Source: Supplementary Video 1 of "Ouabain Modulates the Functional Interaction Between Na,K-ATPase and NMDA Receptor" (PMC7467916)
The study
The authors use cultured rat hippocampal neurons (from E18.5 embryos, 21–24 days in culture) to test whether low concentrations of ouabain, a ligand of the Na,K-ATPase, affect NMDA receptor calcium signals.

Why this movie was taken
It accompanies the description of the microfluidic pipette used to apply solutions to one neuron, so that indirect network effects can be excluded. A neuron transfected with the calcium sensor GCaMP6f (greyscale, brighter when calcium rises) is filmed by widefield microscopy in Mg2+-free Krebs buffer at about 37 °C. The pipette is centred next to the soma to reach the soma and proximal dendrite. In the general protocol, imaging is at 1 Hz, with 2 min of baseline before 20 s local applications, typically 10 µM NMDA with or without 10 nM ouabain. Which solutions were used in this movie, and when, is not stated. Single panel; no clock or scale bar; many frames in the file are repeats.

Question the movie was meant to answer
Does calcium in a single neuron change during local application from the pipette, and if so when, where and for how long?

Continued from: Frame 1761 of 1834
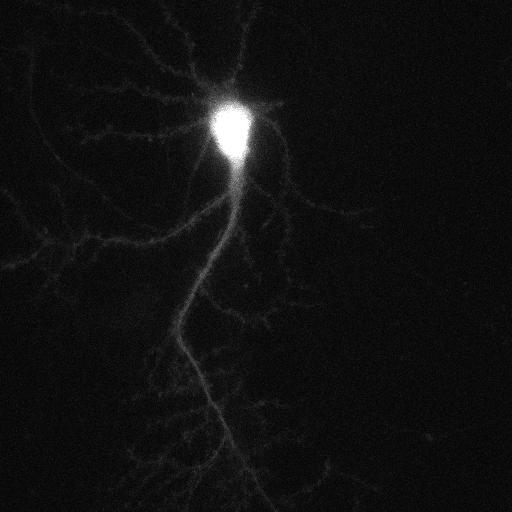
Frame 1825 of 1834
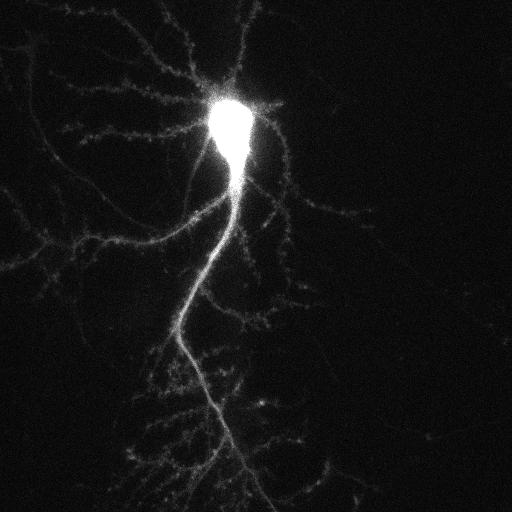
The neuron returns to its own rhythm after the 100 µM NMDA challenge, firing two arbor-wide bursts with no solution caption showing. The soma first completes its delayed recovery, falling partly below saturation. It then refills and falls again while the thin dendrites stay dim, probably from sparse spikes. As it falls, spine-sized spots appear on the thin dendrites, probably scattered synaptic inputs.

Calcium then fills the soma, trunk, tuft, spines and axon, clears almost completely, and surges again. This second burst is still high now, though the axon and far left branch are dimmer than in the first, so it may be weaker or already decaying. Spike volleys with synaptic glutamate explain this reach better than residual agonist.

The unbeaded dendrites and rapid clearance between bursts show no visible lasting damage from the stronger dose. Over the movie, NMDA alone consistently holds calcium up near the pipette for about the length of an application, while bursts produce brief, cell-wide rises. The NMDA+ouabain applications never show a comparable plateau, which fits damping, although background activity and possible differences in delivery leave its size uncertain.

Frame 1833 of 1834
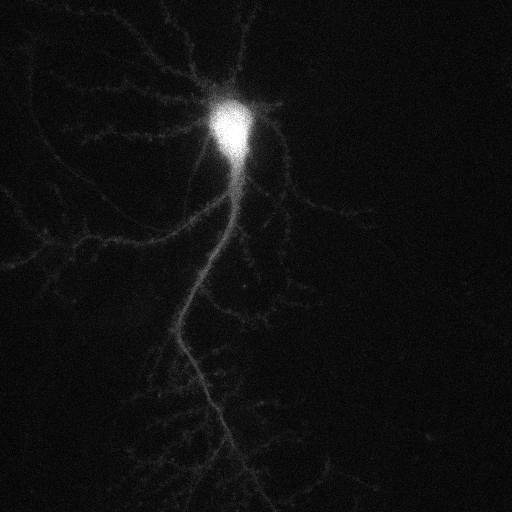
The neuron ends the movie by clearing its last burst, with no solution caption and no new cell-wide calcium entry. Calcium falls quickly in the tuft, spines and thin dendrites. The soma and trunk base decline more gradually, until much of the cell body is below saturation. The same order followed earlier bursts and fits pumps and exchangers emptying thin processes faster than the large soma, although GCaMP6f's own unbinding also limits how fast the signal can fall. Four frames on, the arbor keeps slightly more of its rise than after most recent bursts, so there is no sign that the burst was already far into its decay in my last note, and its peak size stays unknown.

A spine-sized spot near the far end of the curved dendrite briefly outlasts the surrounding fall, then fades, perhaps a late synaptic input. The dendrites remain unbeaded. Recovery after the 100 µM NMDA and two further bursts suggests that calcium extrusion, and the sodium gradient supporting part of it, still work, so any ouabain effect here did not visibly disable clearance.

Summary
This hippocampal neuron combines two calcium routes: NMDA receptors, unblocked in Mg2+-free buffer, and probably voltage-gated channels opened by spikes. Pumps and exchangers then clear the calcium. Each caption lasts about 20 frames, so if it marks the protocol's 20 s application, a frame is about a second.

The arbor starts bright and dims slowly over about 100 frames, much slower than any burst decays. Twelve applications follow: NMDA alone at frames 181, 421, 661, 901, 1021 and 1381, NMDA+ouabain at 301, 541, 781, 1141 and 1261, and 100 µM NMDA at 1725. NMDA alone holds calcium up in the soma, upper dendrites and first stretch of the curved dendrite. NMDA+ouabain never gives a comparable plateau. The 100 µM dose reaches the curved dendrite's far tips.

Between and sometimes during applications, bursts fill the soma, tuft and spines, and often the axon. They are frequent until about frame 900 and sparser later (strongest at 1217, 1321, 1357, 1541, 1685 and 1709). Thin processes clear within about four frames and the soma somewhat later. By 1833 the soma is partly below saturation and the dendrites are unbeaded.

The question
Yes, calcium changes during local application. With NMDA alone, the curved dendrite near the soma holds about three to five times its earlier level for about 20 frames, beginning within about 12 frames of the caption and ending in step with it or shortly after. The trunk, tuft and axon do not share the plateau; their rises during captions are brief bursts (301, 545, 673, 901, 1025 and 1033). The clearest cases are 661 and 1381. The soma recovers more slowly, and saturation hides its peak.

With NMDA+ouabain, the same dendrite sustains at most about 1.8 times its earlier level, and at 1261 nothing above background. All six NMDA plateaus exceed all five NMDA+ouabain responses, in interleaved order, and the dendrites' resting floor stays steady, so rundown and bleaching do not explain it. This fits damping, but it is one cell, and a difference in delivery between pipette solutions would look similar. Bursts mean network effects are not fully excluded.

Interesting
Each NMDA response following NMDA+ouabain is again strong, within about 120 to 240 frames, so the damping, if real, begins within one application and reverses quickly. Rat α3 is half-inhibited near 7 nM ouabain and α1 near 48 µM (PMC12466959), which points to α3, but such fast reversal would be a demanding test of how ouabain binds. I am confident of the separation and unsure of the cause. Swapping the pipette's wells and adding a tracer dye would check delivery; an exchanger blocker would test whether faster extrusion contributes, as proposed in cortical neurons (PMC10417153).

The axon follows arbor-wide rises only loosely at first (correlation with the trunk about 0.4 before frame 240 and 0.6 up to 945) and tightly later (0.94 after 1110), but shows no rise of its own in clean NMDA plateaus. Early events may be more synaptic and later ones more spike-driven, though sampling every fourth frame can miss fast axonal signals. Patch recording during imaging, with ankyrin-G staining to confirm the axon, would test this.

Spine-sized spots light up without filling the dendrite (945, 1213, 1309, 1545). Similar GCaMP6f spine transients in Mg2+-free cultures persist in tetrodotoxin and are nearly abolished by the NMDA-receptor blocker APV (PMC6541874), so these are probably single synaptic inputs. I am fairly confident of that. Counting them in tetrodotoxin, with and without ouabain, would test ouabain at synapses without pipette agonist.

